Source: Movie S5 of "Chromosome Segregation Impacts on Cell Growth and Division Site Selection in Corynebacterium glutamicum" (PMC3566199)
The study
The authors follow single cells of this rod-shaped bacterium, which lacks recognizable Min and nucleoid occlusion systems, in microfluidic chambers. They compare growth, division and DNA in wild type and in mutants lacking the chromosome partitioning genes parA or parB.

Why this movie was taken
To view the nucleoid and the division septum together in living cells. The cells are a parB deletion strain expressing DivIVA-mCherry from the native promoter (red); DivIVA marks cell poles and is recruited late to the mature division septum, which becomes a new pole after division. DNA is stained with Hoechst (blue). Cells grew in BHI medium at 30°C for some generations before staining; the stain is somewhat toxic and slows growth, but divisions already begun are completed. Fluorescence time lapse, single small panel, 33 frames; the matching figure states one image every 5 min. No clock or scale bar is visible in the two frames seen.

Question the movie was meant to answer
In a cell lacking parB, how are the DivIVA signal and the DNA positioned relative to each other over time, and does either change?

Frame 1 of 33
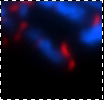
DivIVA binds strongly curved membrane at the poles of *C. glutamicum* and directs new wall synthesis there, so these rods elongate from their tips. It joins the division septum late, once that membrane is curving into two future poles. DivIVA also tethers the chromosome: in other work, ParB bound near the origin interacts with DivIVA, while ParA helps move the duplicated origins apart. Without ParB that link is lost, and with no recognizable Min or nucleoid occlusion system, little is known to keep a septum off DNA. The movie therefore asks whether DivIVA and DNA keep their places relative to each other.

At the start, DNA and DivIVA are unevenly arranged. In the central cell, Hoechst marks an elongated nucleoid, and two strong DivIVA accumulations lie beyond one end of it, with almost no DNA detectable between them. They could be a septum and an old pole bounding a DNA-poor compartment, as expected when segregation fails, but without cell outlines they could belong to different cells. A much weaker DivIVA signal flanks the nucleoid's other part, where DNA staining dims, perhaps a young septum or a neighbour's pole. Nearby cells stain far more brightly, suggesting unequal DNA content or dye uptake.

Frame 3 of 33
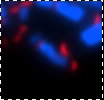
DivIVA gathers at the weak signal between the main nucleoid and its dimmer lobe, nearly doubling there over these roughly 10 minutes, while the two strong foci gain less than a tenth. DivIVA is therefore being added at this site in particular, as expected when a septum curves inward and becomes attractive to it. Slightly better focus on the band could contribute.

The lobe is meanwhile drawing in. Its outer limit retreats by about a quarter toward the band and it becomes slightly brighter, so its DNA is being packed or pulled toward the septum rather than simply lost. Hoechst also brightens strongly in the central cell and its neighbours, too quickly and widely for replication, so dye is probably still entering and may hide some loss from the lobe.

The nucleoid, the weak band and the farther strong focus drift together, while the nearer strong focus stays almost still. The nucleoid's leading end now lies alongside the near focus and points at the far one. This weakens my earlier idea of a DNA-poor compartment between the two foci: the far focus is probably this cell's pole, and the near one may belong to an adjacent cell. Growth or crowding could drive the drift.

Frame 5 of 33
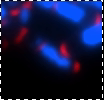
The central cell's DNA is becoming unequal across the weak DivIVA signal: the dim lobe on the outer side shrinks and fades, while the main nucleoid brightens, most of all toward the far DivIVA focus. Continued dye entry could explain the brightening and hide part of the nucleoid's true profile, but not the loss from the lobe. DNA may therefore be withdrawing or being pulled through an unfinished septum into the larger compartment. In other bacteria, FtsK-type translocases move DNA trapped at closing septa; nothing here identifies one, and a lobe tilting out of focus would also fade.

The weak DivIVA signal and the far focus move together with the nucleoid, keeping nearly the same separation, while the near strong focus stays put. This supports a single cell or compartment sliding past a neighbour's DivIVA, with no detectable elongation between those two marks. DivIVA thus holds its place while the DNA on one side of it changes.

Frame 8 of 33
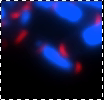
DNA withdrawal from the outer side of the septal signal slows markedly. Over about 15 minutes the main nucleoid fills out into a bright, nearly uniform rod, while the lobe keeps about the same reach and peak brightness and loses at most a little more of its total signal. What is left is a short remnant close against the DivIVA. The neighbouring small nucleoid brightens by about a third over the same period, so continuing dye entry probably explains much of the main nucleoid's gain. The remnant's failure to brighten with it suggests that a little DNA may still be leaving, balanced by new dye, though a slight tilt out of focus remains possible.

The weak DivIVA signal now reads more clearly as a short band across the cell, between remnant and main mass, although its total DivIVA hardly increases in this interval. That strengthens the case for a septum and suggests that DNA is leaving the septal plane rather than DivIVA moving to a DNA-free site. This band and the far focus keep nearly the same separation, so elongation between them is negligible, perhaps because Hoechst slows growth.

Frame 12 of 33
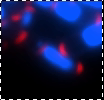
DivIVA builds up at the septum while DNA redistribution stays stalled. Over these roughly 20 minutes the band gains about 30% in DivIVA, roughly twice the relative gain at the far and near foci, and it still lies at the edge of the main nucleoid. This is what a maturing septum should do as its membrane curves into two future poles. The faint remnant beyond the band persists at about the same strength, so the earlier loss has stopped short of completion. A little DNA may be trapped on that side of the septum, or what remains may be out-of-focus light from DNA elsewhere.

The nucleoid's far end becomes blunter and broader, probably through DNA rearrangement within the compartment or further dye binding. The band, nucleoid and far focus drift slightly together, while the neighbour's near focus barely moves. The spacing between band and far focus still shows no clear increase, so polar growth remains negligible, consistent with Hoechst slowing growth.

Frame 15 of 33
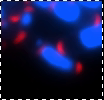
The little DNA left beyond the septal DivIVA band is now a separate patch rather than a tail of the main nucleoid. Over about 15 minutes it changes from a diffuse haze into a small, compact Hoechst spot, with a darker gap between it and the main mass. This favours real DNA trapped in the small compartment over stray light, as I had considered. It may be a chromosome fragment cut off or pinched by the septum, or a residue condensed by Hoechst, since a neighbouring small nucleoid also becomes rounder and brighter. Slightly better focus or more dye could contribute to both.

The main nucleoid still reaches the DivIVA band and fills most of the space toward the far focus, so segregation remains highly unequal. The band and far focus keep their spacing, so there is still no measurable elongation. The near focus shifts slightly away from the far one, further suggesting that it belongs to a neighbour.

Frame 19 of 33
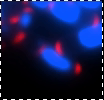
The small compartment beyond the septal DivIVA band loses more than half of its remaining DNA signal. The compact Hoechst patch persists for the first 5 minutes or so, then dims stepwise over the next 15 to a faint haze near the band, while the band stays in place. This weakens my idea of a permanently trapped fragment. The DNA may have been drawn through a still-open septum, as a translocase could do, degraded after being cut off, or spread out within the compartment. The main nucleoid shows no matching gain, but its signal is too saturated to reveal a small one.

Little of the fading is likely to be general. The neighbouring small nucleoid dims by less than a tenth, the main nucleoid's far end draws back only slightly and the two strong DivIVA foci do not dim. Small focus changes could explain these effects but not most of the patch's loss, unless the patch itself moved out of the focal plane.

DivIVA at the band and far focus persists with nearly unchanged spacing. The DNA signal therefore changes around a stably placed DivIVA pattern, with still no measurable elongation.

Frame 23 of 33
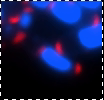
The small compartment beyond the septal DivIVA band is left virtually free of detectable DNA, but its last trace does not leave steadily through the septum. The haze near the band gives way to a very faint compact spot farther into the compartment, which lasts for about two images (5 to 10 minutes into the interval) and then disappears, leaving at most a trace. If this is the same DNA, it moved away from the septum, which favours a small detached, mobile fragment that drifts out of focus or is degraded, and weakens my idea of translocation for this last stage. The signal is close to background, so it could also be a passing particle.

The neighbour's small nucleoid regains brightness and the main nucleoid again reaches slightly nearer the far focus. The earlier dimming and shrinkage were therefore probably focus changes, not bleaching or compaction.

DivIVA at the band and far focus holds its place and spacing, with still no measurable elongation.

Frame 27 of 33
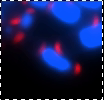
The small compartment is now without detectable DNA: the last trace of Hoechst disappears within about 10 minutes and none returns over the next 10. The septum has therefore probably separated an almost DNA-free cell from one holding nearly all the chromosome, the kind of unequal inheritance expected when ParB cannot help organise and anchor the origins. In other work, deleting the par genes leaves about 20% of cells without DNA (PMC7083940). These frames cannot show whether the septum is sealed, or whether the final trace left, was degraded or went out of focus.

The septal DivIVA band turns. Within about 10 minutes in the middle of the interval it swings by roughly 20 degrees, from oblique to nearly square across the line joining it to the far focus, while the two strong foci keep their orientation. Its DivIVA content and length change little, and the edge of the main nucleoid does not retreat. The septal membrane may be tilting as the two compartments shift against each other, or DivIVA may be shifting along the new pole; without cell outlines neither is shown. The band and far focus keep their spacing, still with no measurable elongation, so the DNA arrangement now looks settled.

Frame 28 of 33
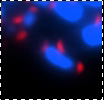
Neither DNA nor DivIVA detectably rearranges over these roughly 5 minutes. Every cell and DivIVA focus shifts by about the same amount in the same direction, so this is the whole field moving rather than growth or sliding of the central cell, and it cannot help decide which cell owns the near focus. The main nucleoid still lies between the septal DivIVA band and the far focus, whose spacing is unchanged, and no Hoechst signal returns to the small compartment beyond the band.

The unequal DNA distribution therefore persists, probably because the septum now blocks re-entry or because nothing is driving DNA back. The band keeps its new orientation, nearly square across the cell. It is slightly softer and fainter, as are the neighbour's small nucleoid and its adjacent faint DNA patch, which points to focus rather than DivIVA loss.

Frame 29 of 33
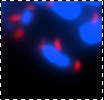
The DNA and DivIVA arrangement holds for another 5 minutes or so. All cells and DivIVA foci again shift together, so the field is moving, with no sign of growth or of the central cell sliding past its neighbour. The main nucleoid still abuts the septal DivIVA band and stops short of the far focus, the spacing between these two DivIVA marks is unchanged, and the compartment beyond the band still shows no Hoechst signal. The chromosome has probably settled in its compartment, with the septum or the absence of any driving force keeping it there.

The neighbour's small nucleoid becomes brighter and more compact again, which fits returning focus better than new DNA or dye within one image. The septal band does not sharpen with it, so focus explains the band's earlier dimming less securely than I suggested. The two cells may lie at different heights, or the band may have lost a little signal, but the difference is too small to call DivIVA loss.

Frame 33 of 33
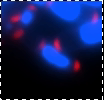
The DNA and DivIVA pattern stays settled through the last 20 minutes or so. The main nucleoid remains between the septal DivIVA band and the far focus, their spacing is unchanged, and no distinct Hoechst signal returns beyond the band. The band becomes slightly more compact within the first 5 to 10 minutes and regains the DivIVA signal it had seemed to lose, so the small loss I considered in the last note is unlikely. The main nucleoid looks marginally broader and the neighbour's small one rounder, more likely focus or dye than DNA synthesis.

Over the whole movie, then, DivIVA keeps its place but not its amount. It roughly triples at the band, mostly within the first 50 minutes, as DNA disappears from the outer side. The septum probably matured over or beside unsegregated DNA, and most of the chromosome ended up in one compartment, as expected when ParB no longer helps organise and anchor the origins. Whether the missing DNA was translocated, degraded or lost from focus remains open, as does septum closure. The near focus moved steadily away from the far focus, to nearly twice the starting distance, while it held its spacing to another neighbour's DivIVA after the first 20 minutes, so it almost certainly belongs to a neighbour. Hoechst toxicity may explain the absence of measurable elongation.

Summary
In *C. glutamicum*, DivIVA marks poles and mature septa and, in other work, holds the origins at the poles (PMC7083940) through ParB. In this parB mutant, a weak DivIVA band, probably a septum, initially lies across an elongated nucleoid, with a dim DNA lobe on its outer side. Times assume 5 min per image. DivIVA at the band roughly doubles in the first 10 min and triples by about 50 min, far more than at the two strong foci, so the septum is probably maturing. The lobe first draws in toward the band, loses about half its signal by 20–30 min, then stalls as a short remnant while the main nucleoid brightens, partly because dye is still entering. The remnant becomes a separate compact patch by about 70 min, fades to haze by 90 min, reappears briefly as a faint spot farther from the band and is undetectable by about 120 min. Soon after the last trace goes, the band completes a turn of roughly 20 degrees to lie nearly square across the cell. Its spacing to the probable old pole stays within a few percent to 160 min, so elongation is negligible, perhaps because of Hoechst; unstained cells of this strain in Movie S4 kept growing and dividing over the same time. The likely outcome is one compartment with most of the chromosome and one nearly without DNA, as expected if septum placement ignores DNA and origins are not anchored. Transfer through the septum, degradation and loss of focus all remain possible.

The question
The movie answers this partly. The weak DivIVA band starts over or beside DNA, with Hoechst signal on both sides (frame 1). DivIVA keeps its position relative to the far focus but accumulates about threefold, mostly by frame 10 or so, and its band turns around frames 24–26. The DNA changes more: the outer lobe contracts (frames 1–5), stalls (frames 5–12), becomes a patch (frame 15), fades to haze (frame 19) and is gone by frame 25, with no return at frame 33. So DNA clears from one side of a stably placed, growing DivIVA mark, and the main nucleoid still abuts it. The limits are one cell, no outline or membrane stain, saturated Hoechst and focus changes. Septum closure and the fate of the lost DNA are not shown, and without a stained wild type the effect cannot be assigned to parB loss.

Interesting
1. DNA clearance is slow and uneven: fast for about 20–30 min while DivIVA builds up at the band, stalled until about 70 min, then a compact patch that fades. This could mean translocase pumping followed by cutting and degradation of a trapped fragment. *C. glutamicum* does have an FtsK translocase that moves to the septum late in the cell cycle (PMC11898615), but nothing here reports it. My confidence is low to moderate. Tagging or depleting FtsK, labelling loci on both chromosome arms and taking z-stacks would test it.

2. The main nucleoid abuts the septal band yet leaves a persistent gap before the far DivIVA focus (frames 8–33). DNA may be untethered from the old pole without ParB. I am moderately confident of the gap but less so of the cause, since that focus is only probably this cell's pole. Labelled origins with a membrane stain, in wild type and mutant, would test it.

3. Nearby nucleoids differ greatly in size and Hoechst signal, from a small compact body to very large masses. Earlier unequal divisions could have left cells with different chromosome numbers. My confidence is low, because dye uptake, overlapping cells and saturation could mimic this. Unsaturated imaging of a chromosomal DNA-binding protein, with origin counts and lineage tracking, would test it.

